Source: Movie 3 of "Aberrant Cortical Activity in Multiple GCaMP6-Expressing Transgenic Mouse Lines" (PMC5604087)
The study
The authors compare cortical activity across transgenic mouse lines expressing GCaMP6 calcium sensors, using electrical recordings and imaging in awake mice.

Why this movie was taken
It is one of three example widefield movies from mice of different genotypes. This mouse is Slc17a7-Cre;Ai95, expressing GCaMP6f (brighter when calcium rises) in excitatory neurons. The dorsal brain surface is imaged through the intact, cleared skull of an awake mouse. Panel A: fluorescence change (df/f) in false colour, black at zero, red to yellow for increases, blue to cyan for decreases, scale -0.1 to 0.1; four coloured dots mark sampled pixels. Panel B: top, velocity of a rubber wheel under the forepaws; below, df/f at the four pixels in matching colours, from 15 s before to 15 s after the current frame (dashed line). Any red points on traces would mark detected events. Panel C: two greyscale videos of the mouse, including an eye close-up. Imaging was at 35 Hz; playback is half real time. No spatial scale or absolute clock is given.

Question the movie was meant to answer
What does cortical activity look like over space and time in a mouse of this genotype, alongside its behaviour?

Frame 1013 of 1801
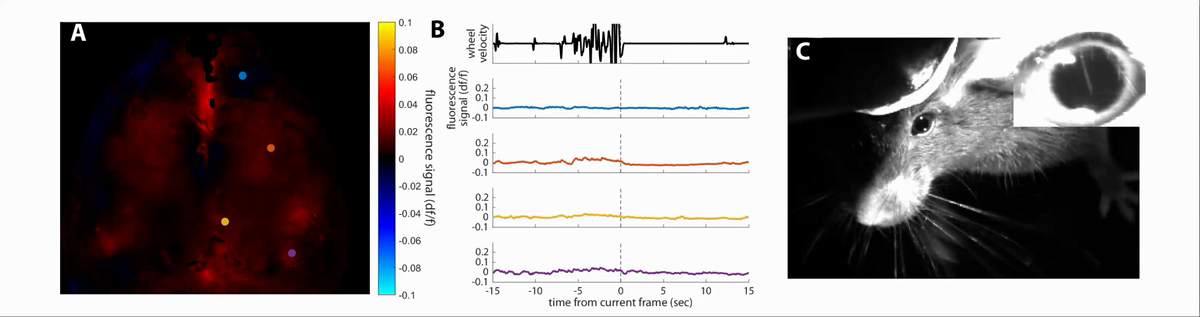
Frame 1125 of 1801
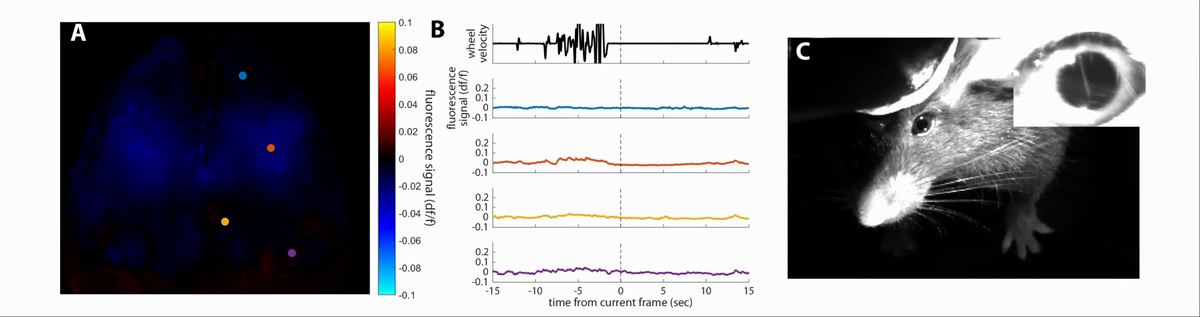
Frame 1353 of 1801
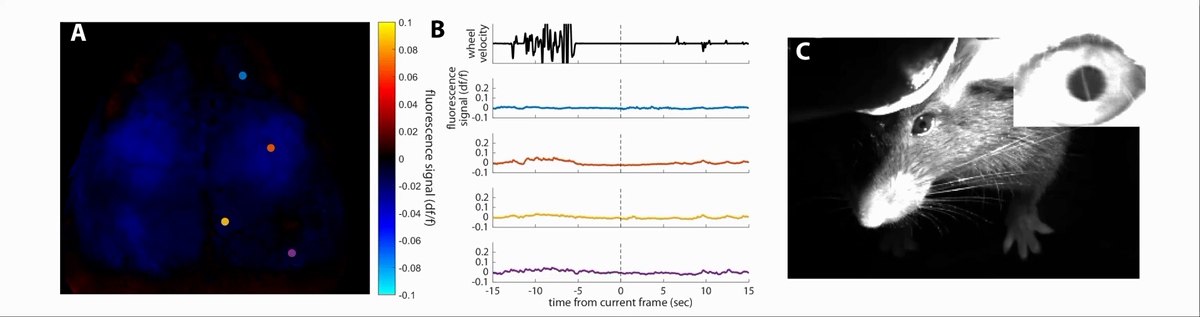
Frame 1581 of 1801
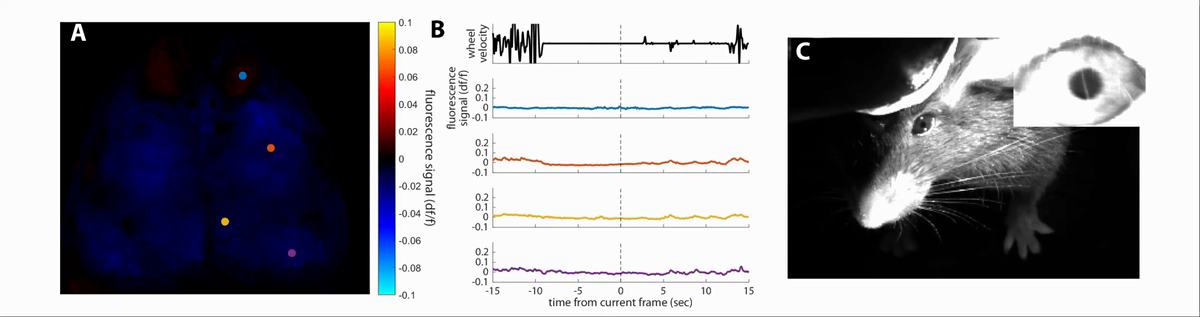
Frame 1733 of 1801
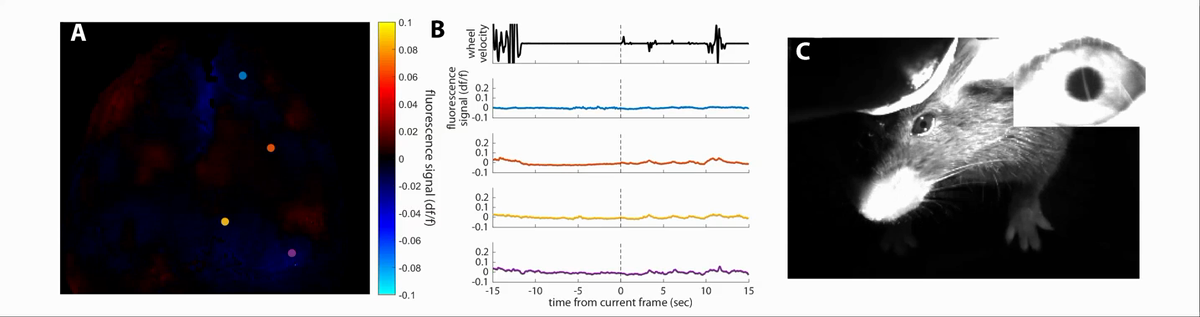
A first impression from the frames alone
A long, bilateral, area-specific depression occupies the territory that was most active during the bout. Seen: once the wheel stops, both sensorimotor areas fall to about -2% df/f (frames 1081-1389) and recover only slowly by 1698, more than 10 s later. The low zone largely matches the zone raised in frames 749-989. Posterior cortex keeps fluctuating around baseline, and the pupil shrinks much earlier. Known: GCaMP6f decays in under a second, so indicator kinetics cannot hold this dip. Inference: either use-dependent low firing (adaptation, afterhyperpolarisation or inhibition) or local hyperaemia absorbing light where activity was high. The first would be a neuronal after-effect of movement. A baseline that includes the bout could deepen it.

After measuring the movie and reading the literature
Sensorimotor cortex stays dim after one movement bout
After one several-second burst of movement in one mouse, the patches of cortex that had lit up went about 2% dimmer than before for some 11 seconds, but blood absorbing the light, which this recording is not described as correcting for, could produce this as well as quieter neurons.

The count comes first: one long dip, after 1 of 8 wheel events in one mouse, and in none of the two other movies. The tests that would assign a cause (a blood-insensitive channel, spiking, a GFP mouse, repeated long bouts) cannot be run on these files.

What is seen is solid. In this Slc17a7-Cre;Ai95 mouse the limb sensorimotor cortex of both hemispheres brightened by about 3% during a bout of several seconds. Within about a second of stopping it fell below its pre-bout level, reached about -2% at 22-23 s and half-recovered only at 28.4-28.7 s. A pre-bout baseline makes the dip slightly deeper. The more active a place had been, the deeper it fell (r = -0.73 to -0.83), and this holds outside the strongly active zone too (r = -0.74). Pixels are not independent, so this describes one event.

Two parts of the first description fail. The left side did not recover gradually: it stayed near -1.8% until the mouse moved again. And the low signal was not confined to sensorimotor cortex: retrosplenial and visual cortex sank later to about -1%.

The cause is open. The paper used one blue excitation band and describes no correction for blood absorption. The signal sagged during the bout, and that sag's map resembles the dip, as growing blood volume would predict. Raw GCaMP images can be dominated by such negative contrast, and haemoglobin returns slowly in trials with much running. Against this, only decays of 16 s or longer fit, and the fitted dip starts too deep.

A neuronal after-effect is possible: sensorimotor fluctuations shrank and the pupil recovered earlier. But right visual cortex lost more fluctuation without an early dip. Stillness alone is unlikely: an 8.7-s gap between wheel events before the imaging left the orange trace near +0.2%, although small twitches occurred and no video covers it. A slow filter remains possible, since slow kernels fit; unequal undershoots between areas speak against it.

The other movies come from epileptiform mice and are no fair control. Text passages and Figures 1, 2, 3 and 5 do not report the dip.

I judge this a single uncommented case that most probably reflects a widely recognised widefield confound, perhaps mixed with stillness. A reflectance channel during bouts of varied length would settle it.

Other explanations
1. Neuronal after-effect or quiet sensorimotor state (about 25%). For: onset within about 1 s; outlasts the pupil; 0.4-3 Hz pixel RMS falls in right S1 (0.24 in still pre-bout windows to 0.13) and left S1 (0.24 to 0.18) but not left V1 (0.40 to 0.47). Against: right V1, which barely dips at first, loses more (0.52 to 0.23); only 5 s of still comparison. No spiking.

2. Immobility alone (about 8% as sole cause). For: the dip spans the longest still period (12.0 s) and ends with movement. Against: an 8.7-s gap between wheel events before the imaging (-10.7 to -2.0 s) leaves the orange trace at +0.22% on average, though sub-threshold wheel twitches occur there and no video covers it. In an equally still pre-bout window (face/whisker motion 2.85/1.31 versus 2.95/1.33) S1 was -0.26/-0.22%.

3. Processing, e.g. slow high-pass filter (about 10%). For: slow kernels fit best; an undershoot scaling with the bout is what a filter gives; the UCL Methods do not give the df/f baseline or filtering. Against: one filter should scale all pixels alike, but factors at tau 16 s range from 1.06 (right V1) to 3.9 (right S1), higher still in weak frontal/lateral ROIs; dip/bout is about -0.15 at the midline sinus and -0.57 in S1. Areas have different later activity, so this is not decisive.

4. Bout-inclusive baseline: rejected; the dip is larger against a pre-bout baseline.

5. Indicator decay: cannot give an 11-s sub-baseline dip (established knowledge).

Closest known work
NEAREST: PMC5003860 (opened, passages): widefield GCaMP in awake mice; raw map dominated by negative haemodynamic contrast, corrected image with only minor vessel artefacts. Same: green fluorescence negative in a responding area before correction. Differs: 5-s whisker stimulus, map at 1.7 s from onset, not after a movement bout. Left as new: only the example, an 11-s, activation-graded dip after one bout.

PMC12119086 (opened): GFP mice show locomotion and visual responses over dorsal cortex, explained largely by vessel occlusion. Differs: V1 and ACC, ONSET responses (a transient increase in V1); no limb-cortex dip after stopping in the passages read.

PMC9010417 (opened): HbT returns more slowly in high-locomotion trials (1.019 versus 0.994 at 15-20 s). Differs: reflectance, whisker cortex; trials were ranked over the full 25 s, so movement may continue late.

PMC11931294 (opened): locomotion haemodynamics by vessel type; no calcium.

PMC7556878, PMC5883328: abstracts only: locomotion dilates somatosensory arteries; arousal effects depend on modality.

PMC4138354: not available.

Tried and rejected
Pre-bout rebaselining: dip persists. One-pole high-pass prediction at tau 4-30 s: unequal scale factors. Fast haemodynamic kernels, 1-4 s: poor fit. Face-motion drive: worse overall fit than wheel (R2 0.53-0.70 versus 0.67-0.87). Fine vessel-scale maps: late bout and dip anticorrelate (-0.35 to -0.60), which either blood or calcium could give. Loss of fast fluctuations as neuronal proof: rejected, because right V1 loses more without an early dip. Event-by-event test: 1 of 8 wheel events followed by a long dip; dependence on bout length cannot be tested with one long bout. Pre-bout troughs: at 10.6-11.1 s S1 briefly nears -1%, with a map only weakly like the dip (r = 0.33); a 7.8-8.3 s trough map is more alike (r = 0.58), which counts somewhat against uniqueness of the pattern. Movie 2 undershoots after epileptiform events (-4.4% at about 0.9 s, map r = -0.93): last about 2 s, not counted as repeats; Movie 1 events give r = -0.44.

